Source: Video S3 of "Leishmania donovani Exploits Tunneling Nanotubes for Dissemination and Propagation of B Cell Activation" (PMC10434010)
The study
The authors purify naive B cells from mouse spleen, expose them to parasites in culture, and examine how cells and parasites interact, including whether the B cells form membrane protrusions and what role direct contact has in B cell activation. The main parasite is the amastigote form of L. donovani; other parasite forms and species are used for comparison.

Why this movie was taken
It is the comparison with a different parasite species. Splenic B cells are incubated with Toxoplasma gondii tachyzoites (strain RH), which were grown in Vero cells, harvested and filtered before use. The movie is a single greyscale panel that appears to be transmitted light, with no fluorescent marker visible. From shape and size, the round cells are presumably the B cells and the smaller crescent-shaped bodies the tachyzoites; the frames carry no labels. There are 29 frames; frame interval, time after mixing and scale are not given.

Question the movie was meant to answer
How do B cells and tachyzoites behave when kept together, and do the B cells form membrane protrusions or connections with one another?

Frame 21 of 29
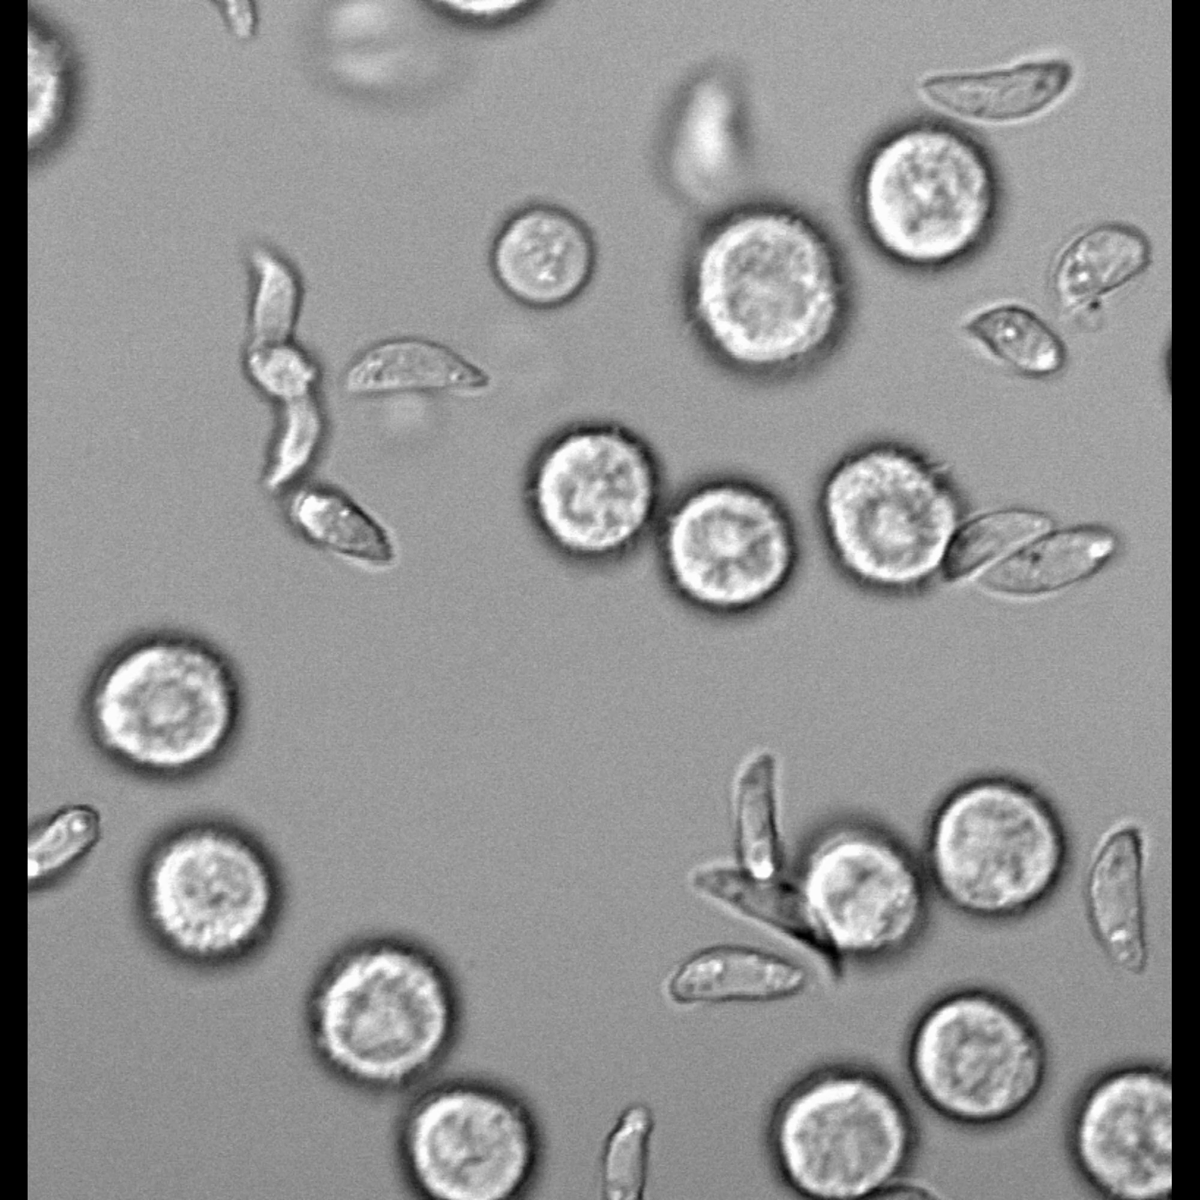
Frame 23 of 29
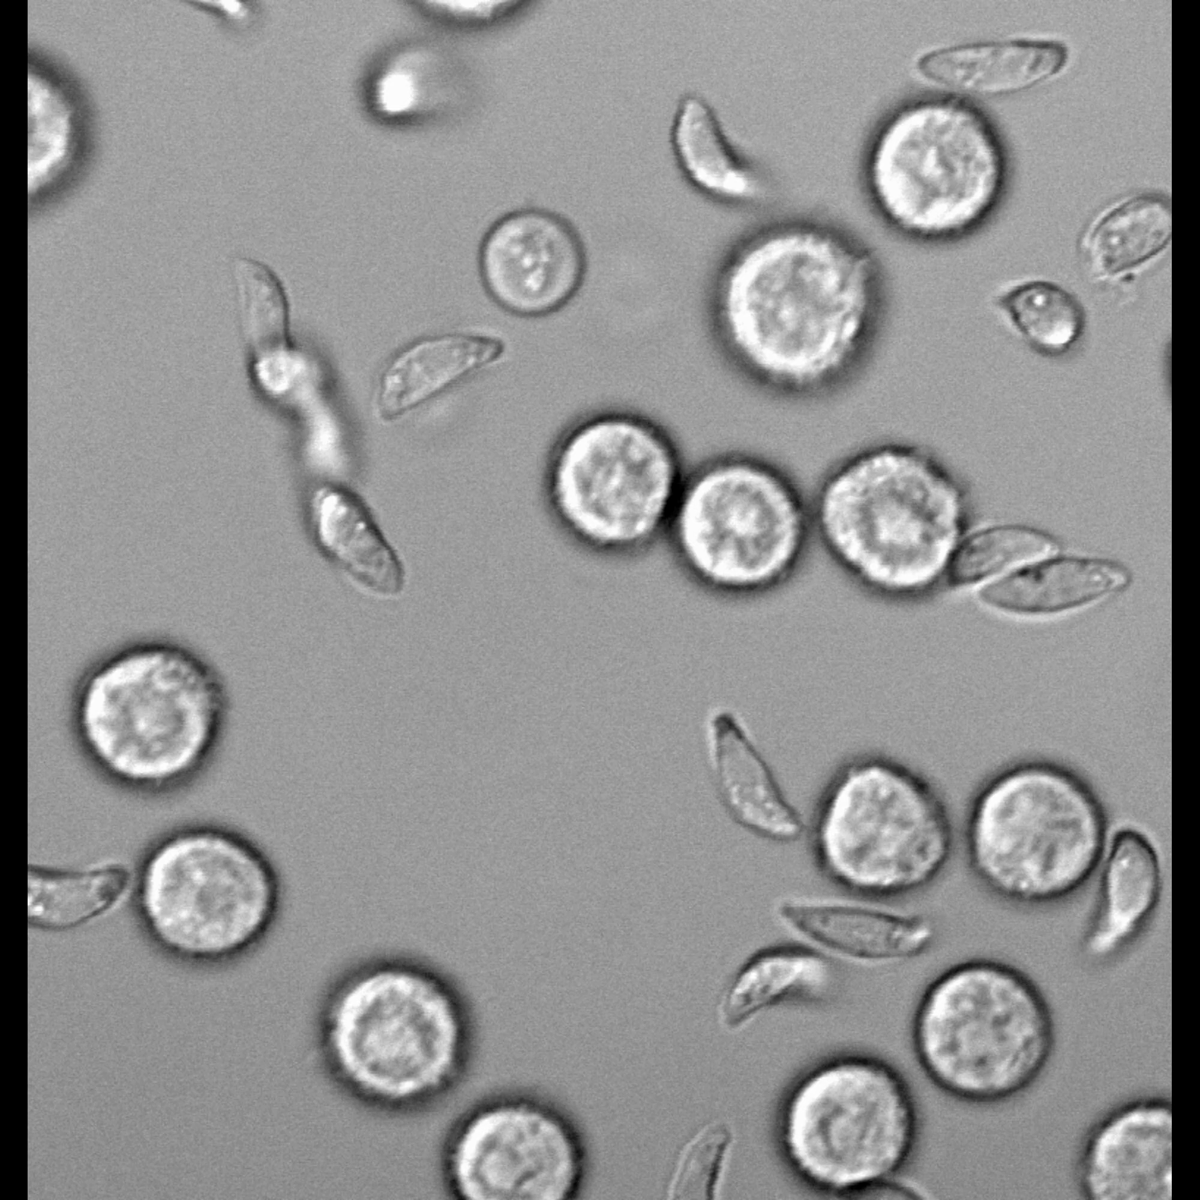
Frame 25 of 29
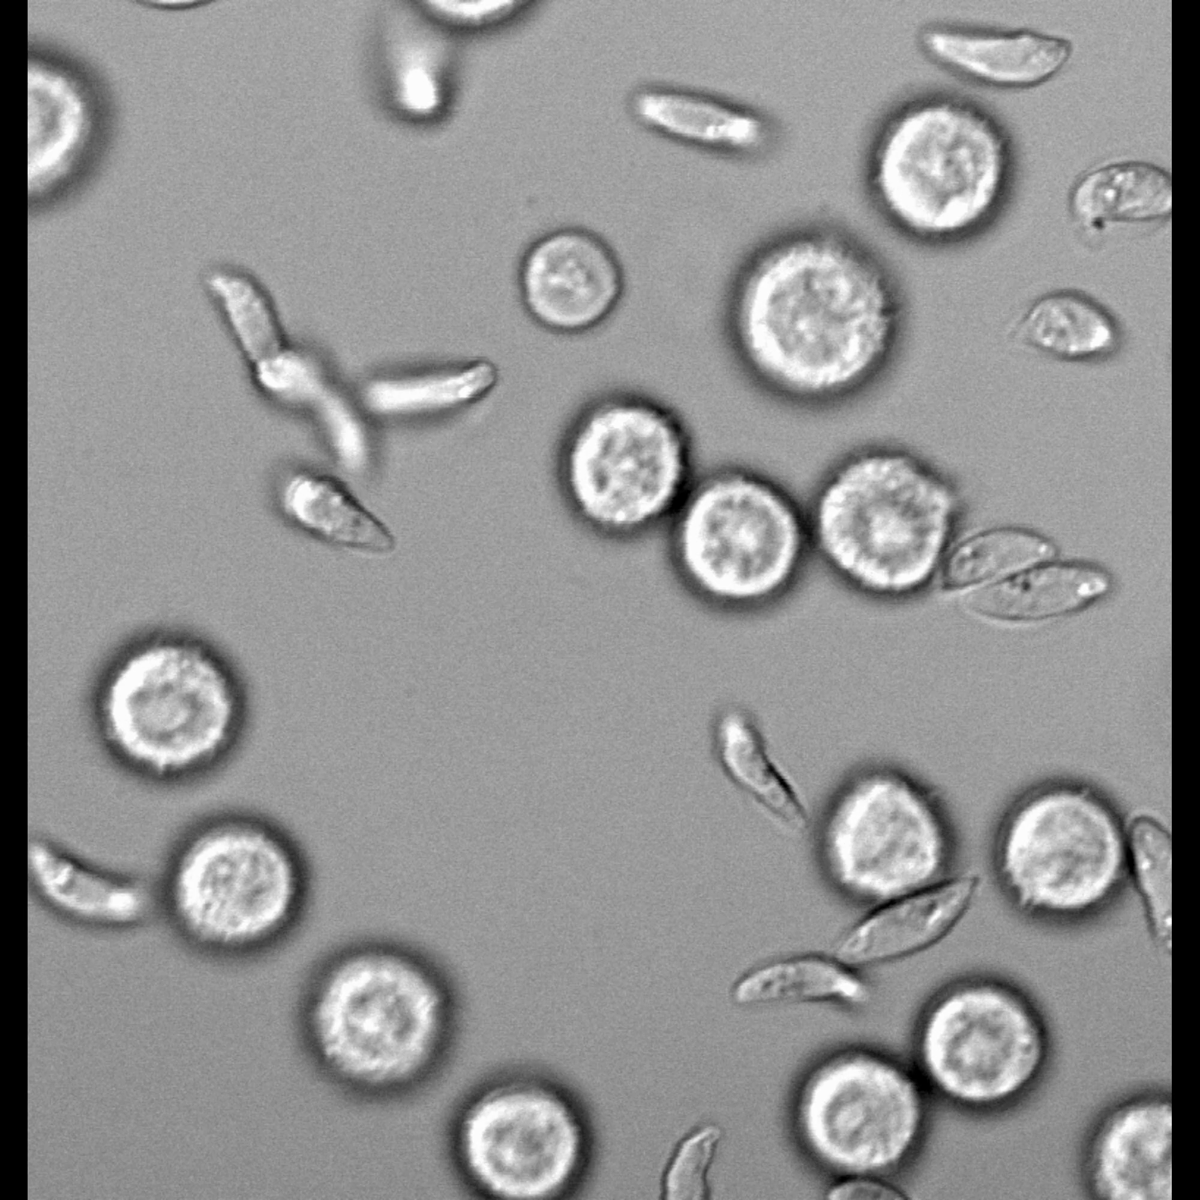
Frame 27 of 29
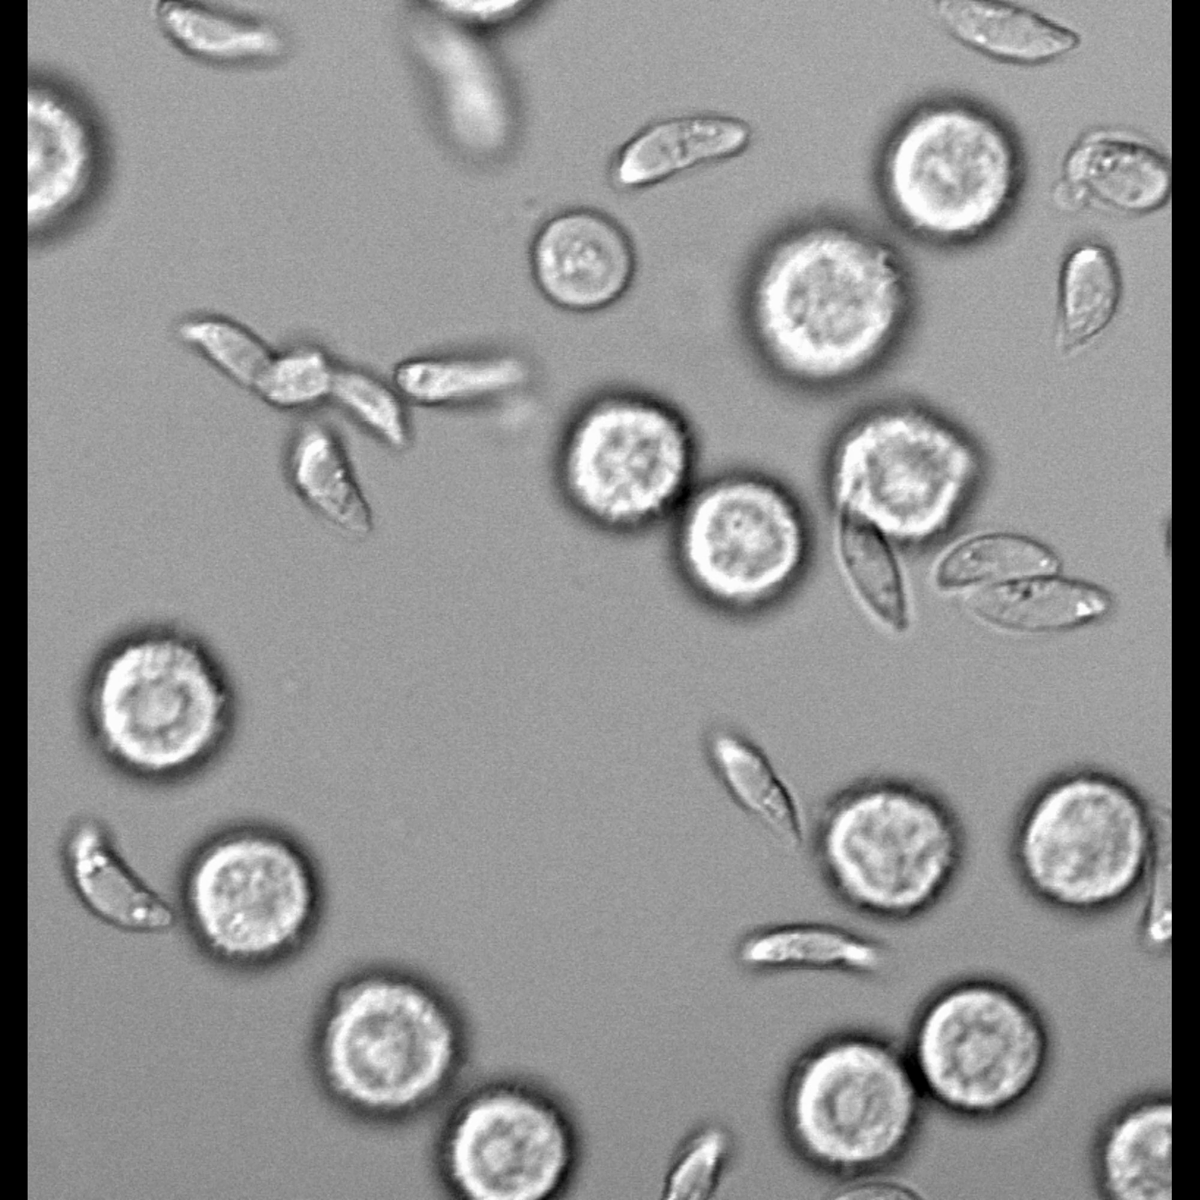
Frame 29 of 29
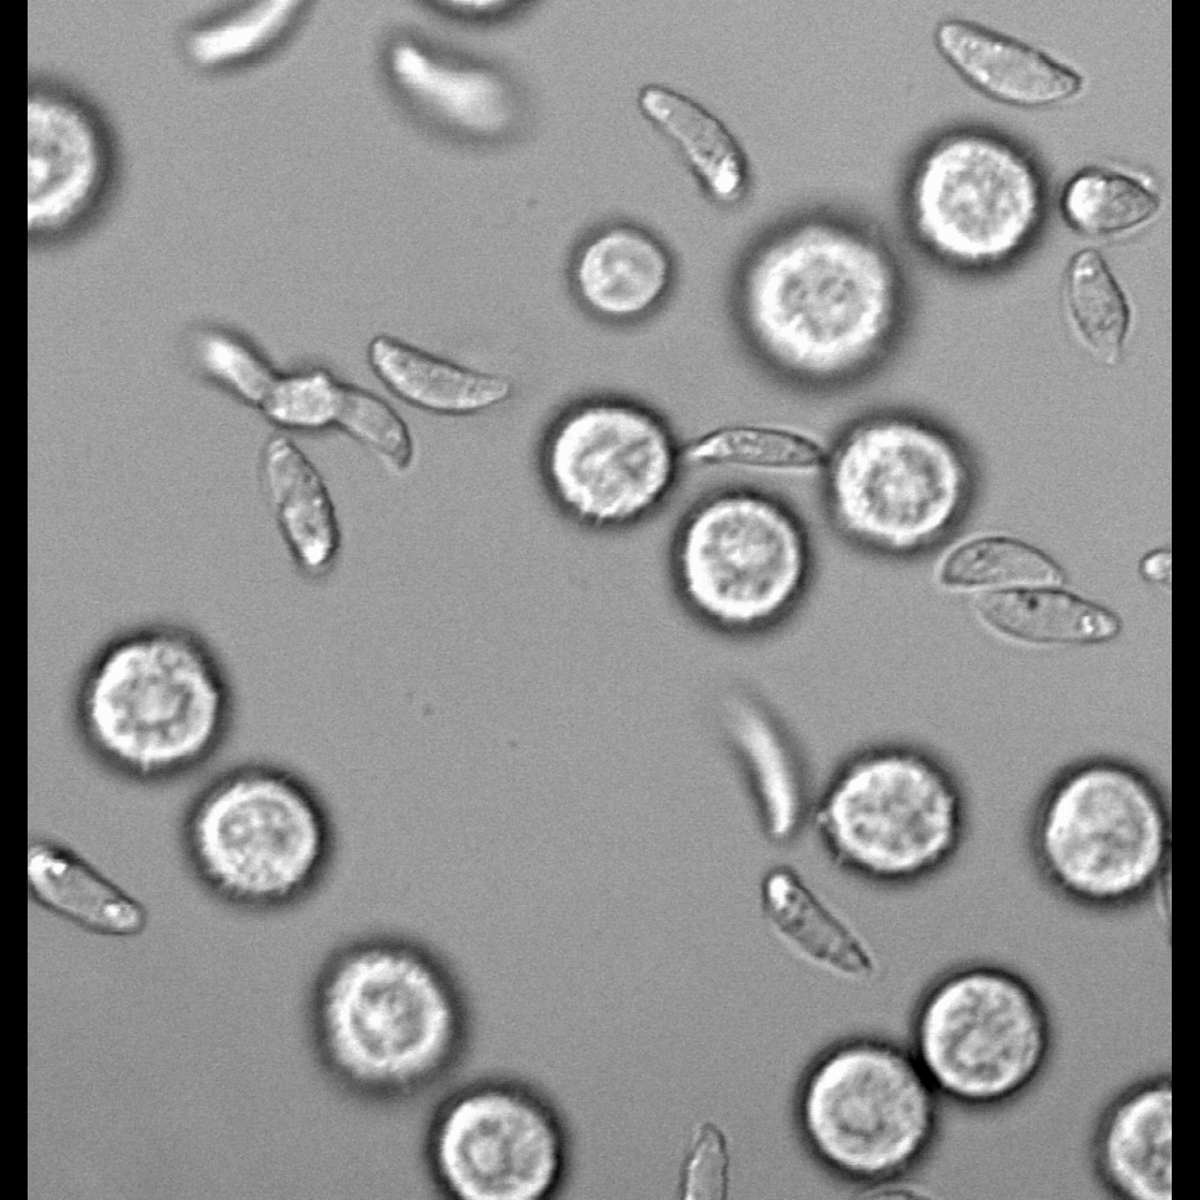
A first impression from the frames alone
One tachyzoite apparently glides along a steadily curving path, touches a B cell, slows, and does not enter. Seen: a full-length crescent takes several steps of about one body length. Its heading turns progressively to the same side, its steps shorten after it reaches the end cell, and it ends lying outside between two cells. Nearby parasites barely move. Established: tachyzoites glide on curved or helical paths and normally invade tip first through a tight constriction. Inference: this is active gliding, and the parasite engaged the B cell without committing to entry, so the naive B cell may give poor grip or lack an entry trigger. Identity between frames is assumed.

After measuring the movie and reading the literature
A gliding Toxoplasma passes B cells without entering
In the last five frames what appears to be one Toxoplasma parasite moves off from beside a B cell along a left-turning path, slips past a second B cell and is still outside, between two cells, when the movie ends.

What cannot be tested comes first. The movie has no time scale, no label, no permissive cell and no entry or injection stain, so neither speed, nor entry rate, nor cause can be measured. The finding is one path in one movie.

The movement is seen. A crescent-shaped parasite lies under the tapered B cell in frame 25, stands above that cell in frame 26, overlaps the lower flank of the row's end cell in frame 27, appears on its upper left in frame 28 and lies between the end cell and the far cell in frame 29. Its steps are 216, 155, 125 and 45 px for a body of about 134-156 px, and its heading turns 146 degrees counterclockwise, unevenly. Of three parasites measured, it alone travels; the other two step 1-24 px. Other local parasites remain in place, so I infer one parasite gliding actively (about 0.8).

Several measurements limit this. The first step exceeds a body length, so identity across it is inferred. B cells drift by up to about 40 px in the same frames, less than the parasite's path. A single circle accounts for less turning than the body shows. Whole-image registration could not serve as a drift test.

The first reading also needs correcting. The parasite had lain against the tapered cell in frames 21-25, so this is a departure from one B cell followed by an encounter with another. The shortening of steps starts with the step that ends at the end cell, but the only short step is the last before the movie stops. Neither stopping nor refusal to enter is established: 0 entries at 2 apparent contacts by frame 29. A neighbour apparently made a similar jump between frames 20 and 21. Widening of the row is close to fit noise.

Counterclockwise gliding of tachyzoites is established, with the apical end leading in circles; handedness of this microscope is unknown. Touching several host cells and leaving some without entry is described for Babesia, and Toxoplasma can inject proteins into cells it does not invade. What is left as new is the setting among naive B cells.

The paper uses the movie only to say that tachyzoites do not induce membrane connections. I found no mention of gliding or entry in the text passages, Fig 2, Fig S2 or the supplement text. No tachyzoites were recognised in the five other movies opened.

Verdict: probably a genuine but ordinary gliding event; the B-cell explanation is untested.

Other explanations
1. Flow or field drift: B cells drift up to about 40 px over frames 25-29, but measured neighbours do not share the motion and its direction turns by about 85 degrees. About 0.05.
2. Different parasites at successive positions, for example one arriving from above the focal plane: parasites do enter focus elsewhere and the first step has no overlap; but matched disappearances would be needed and none was seen. About 0.1.
The remaining rivals concern what the contact means and are compatible with gliding.
3. Failed entry, with or without injection: no constriction was seen, no reporter. Cannot be excluded; about 0.1.
4. Entry later: cut off by the end of the movie. Cannot be excluded.
5. Passage over or under the end cell rather than true touch: frames 27-28 show overlap in projection. Cannot be separated in one plane.

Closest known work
Nearest for the movement: PMC3906025 (opened at passages), which describes counterclockwise circular gliding, helical gliding and twirling of T. gondii on 2D surfaces. Same: parasite and counterclockwise arc. Differs: no B cells.
Nearest for contact and leaving: PMC3323635 (opened at passages): Babesia merozoites attach to several red cells during gliding before invading one, and some detach without invading. Differs: parasite and host cell.
PMC11631758 (opened at passages): circular gliding with the apical end leading.
PMC3406079 (opened at passages): Toxoplasma injects rhoptry proteins into cells it does not invade; the flow gate I read excluded CD19+ cells.
PMC5242020 (search abstract only): attachment and gliding efficiency.
Left as new: only the setting, one tachyzoite among naive mouse B cells. Searches returned no live imaging of this; limited to the open literature.

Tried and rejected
Whole-frame registration as a drift test: uninformative. Automatic segmentation merged touching parasites and cells, so end points were read by hand. Circle fits to B cells to test whether the parasite pushes the row apart: change lies close to the spread of earlier frames. Single-circle fit of the path: spans less than the body turned. Speed in micrometres per second: not possible. My earlier statement that slowing began before the end cell was reached is withdrawn: the first shorter step ends at that cell.

